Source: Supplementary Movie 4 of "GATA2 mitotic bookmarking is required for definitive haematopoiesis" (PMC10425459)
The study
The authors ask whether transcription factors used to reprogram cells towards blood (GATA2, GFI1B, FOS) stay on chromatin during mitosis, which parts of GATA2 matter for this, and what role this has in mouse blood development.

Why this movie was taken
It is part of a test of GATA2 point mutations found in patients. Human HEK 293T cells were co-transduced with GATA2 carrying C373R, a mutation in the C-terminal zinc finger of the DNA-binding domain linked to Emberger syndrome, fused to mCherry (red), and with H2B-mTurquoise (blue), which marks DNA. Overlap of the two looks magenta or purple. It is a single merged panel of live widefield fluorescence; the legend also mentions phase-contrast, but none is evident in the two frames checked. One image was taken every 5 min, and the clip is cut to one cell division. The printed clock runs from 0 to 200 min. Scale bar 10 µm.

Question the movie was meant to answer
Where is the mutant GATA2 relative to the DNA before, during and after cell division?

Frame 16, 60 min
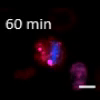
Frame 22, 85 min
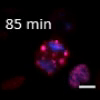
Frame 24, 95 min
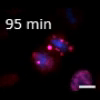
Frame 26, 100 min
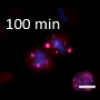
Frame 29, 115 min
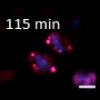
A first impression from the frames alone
Mutant foci assemble in metaphase, survive division and fade in early G1, the life cycle of mitotic remnants of nuclear bodies. Seen: fine speckles at 40 min become discrete bright foci from 45-50 min, persist outside the DNA through anaphase and division, and mostly dim at 170-200 min as the nuclei brighten. Established: some nuclear-body components follow a similar cycle. Splicing factors gather in mitotic interchromatin granules, and PML forms mitotic accumulations that become cytoplasmic PML-nucleoporin bodies in early G1. GATA2 has been reported to interact with PML. Inference: the foci may be mutant GATA2 riding on or trapped in such bodies rather than plain misfolded aggregates. Aggregation remains at least as likely, because the damaged zinc finger probably misfolds. The dimmer second cell lacks lasting large foci, so dose or cell state matters.

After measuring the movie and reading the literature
Mutant GATA2 clumps during division, then redissolves
In one dividing cell filmed closely, a disease-linked form of the blood regulator GATA2 gathered into bright dots outside the chromosomes, passed as dots into both daughter cells, and faded about 80-100 minutes after the chromosomes separated while the nuclei brightened.

The movie cannot identify the foci: no marker for PML, speckles, chaperones or ubiquitin was imaged. What it shows is a time course, in one of two scorable dividing C373R cells and both of its daughters.

In that cell the mutant GATA2 fills the nucleus before division and matches DNA, with no discrete foci at 15-25 min. When the nucleus breaks down it leaves the chromosomes and becomes granular. Granules sharpen into foci at 45-60 min, persist through anaphase (80-85 min) and enter both daughters, 8-10 in all. The share of red in unusually bright pixels is 19% at 115 min, 9% at 165 min and under 1% by 200 min, while total red does not fall. That favours redistribution over destruction, within the limits of compressed display data. Duplicated frames and a few clipped pixels do not explain it.

The second C373R cell counts against a general claim. It also clears its chromosomes but forms only 0-2 transient foci. It has about a quarter of the first cell's red, so expression may matter; two cells cannot show it.

Leaving the chromosomes is not sufficient. The nuclear-localisation deletion, in the same cell type, is off the DNA yet smooth at metaphase, and FOS in fibroblasts is smooth. L359V stays on chromatin. The C-finger deletion and four other C-finger mutants show granules or foci. The best explanation is reversible assembly of a damaged, overexpressed protein after its release. Misfolding is inferred, and the authors note foci in three N-finger mutants that stay on chromatin.

The nuclear-body idea has a real parallel: PML bodies cluster in mitosis and shrink slowly in G1 cytoplasm without proteolysis. But those bodies exist before mitosis and no matching red dots are seen then. Misfolded nuclear aggregates are also released at envelope breakdown and cleared around division, so fading does not separate the two.

Much of this is already in the source. Supplementary Fig. 2h appears to be this very cell. Stills of R361L, R396Q and R398W show foci mostly gone by the next interphase. In the review file a reviewer raises the mitosis-specific foci and the authors concede possible poor folding. What is left is the measured timing in C373R.

Verdict: the observation is sound but ordinary and largely in the source; the nuclear-body reading is untested. Blue signal inside foci remains unexplained.

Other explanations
1. Mutant GATA2 on mitotic PML accumulations that become cytoplasmic PML-nucleoporin bodies: about 12%. For: those bodies cluster in mitosis and shrink slowly in G1 cytoplasm without proteolysis, like the timing here. Against: PML bodies exist before mitosis, but 0 matching red dots were found at 15-25 min, so loading would have to be mitosis-specific; no marker. 2. Splicing-factor granules: about 5%. Against: foci last at least 80 min after anaphase, long for these (established knowledge, not tested). 3. Endosome/lysosome capture or autofluorescence: about 8%. For: blue in foci. Against: onset follows nuclear breakdown; absent from L359V. 4. Focus, bleaching or compression artefact: under 5%; the paper's sharper stills show the foci. 5. Other or mixed: about 5%.

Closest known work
PMC10425459 (source, opened): same foci, shown and discussed; left over is only the measured time course and fading in C373R. PMC6721746 (opened, passages; PML bodies in mitosis): similar mitotic clustering and slow loss in G1 cytoplasm; differs in protein and in starting from existing bodies. PMC12143881 (opened, passages; aggregate clearance in division): nuclear misfolded aggregates released at envelope breakdown and mostly cleared by early G1; differs because they precede mitosis and decline through it. PMC11067031 (search result only, not opened): PML::RARA and GATA2 interact via DNA templates, a fusion protein and not evidence for this mutant in PML bodies.

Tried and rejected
Loose detector: 4-7 peaks on nuclear texture before division, so a relative threshold was used. That detector still gives up to 5 peaks in L359V and 4 in wild-type GATA2 and late FOS; images show chromatin or nuclei for these, so raw counts alone are not specific. L359V whole-region ratios (up to 10) include dim halo and were discarded. Focus-on-DNA counts were dropped because blue in foci contaminates the DNA mask. Compression blur should raise green and blue equally, so it does not fully explain blue in foci. Total red was re-measured in a tighter region to exclude the neighbour: still no fall. Searches found no separate report of C373R mitotic foci.

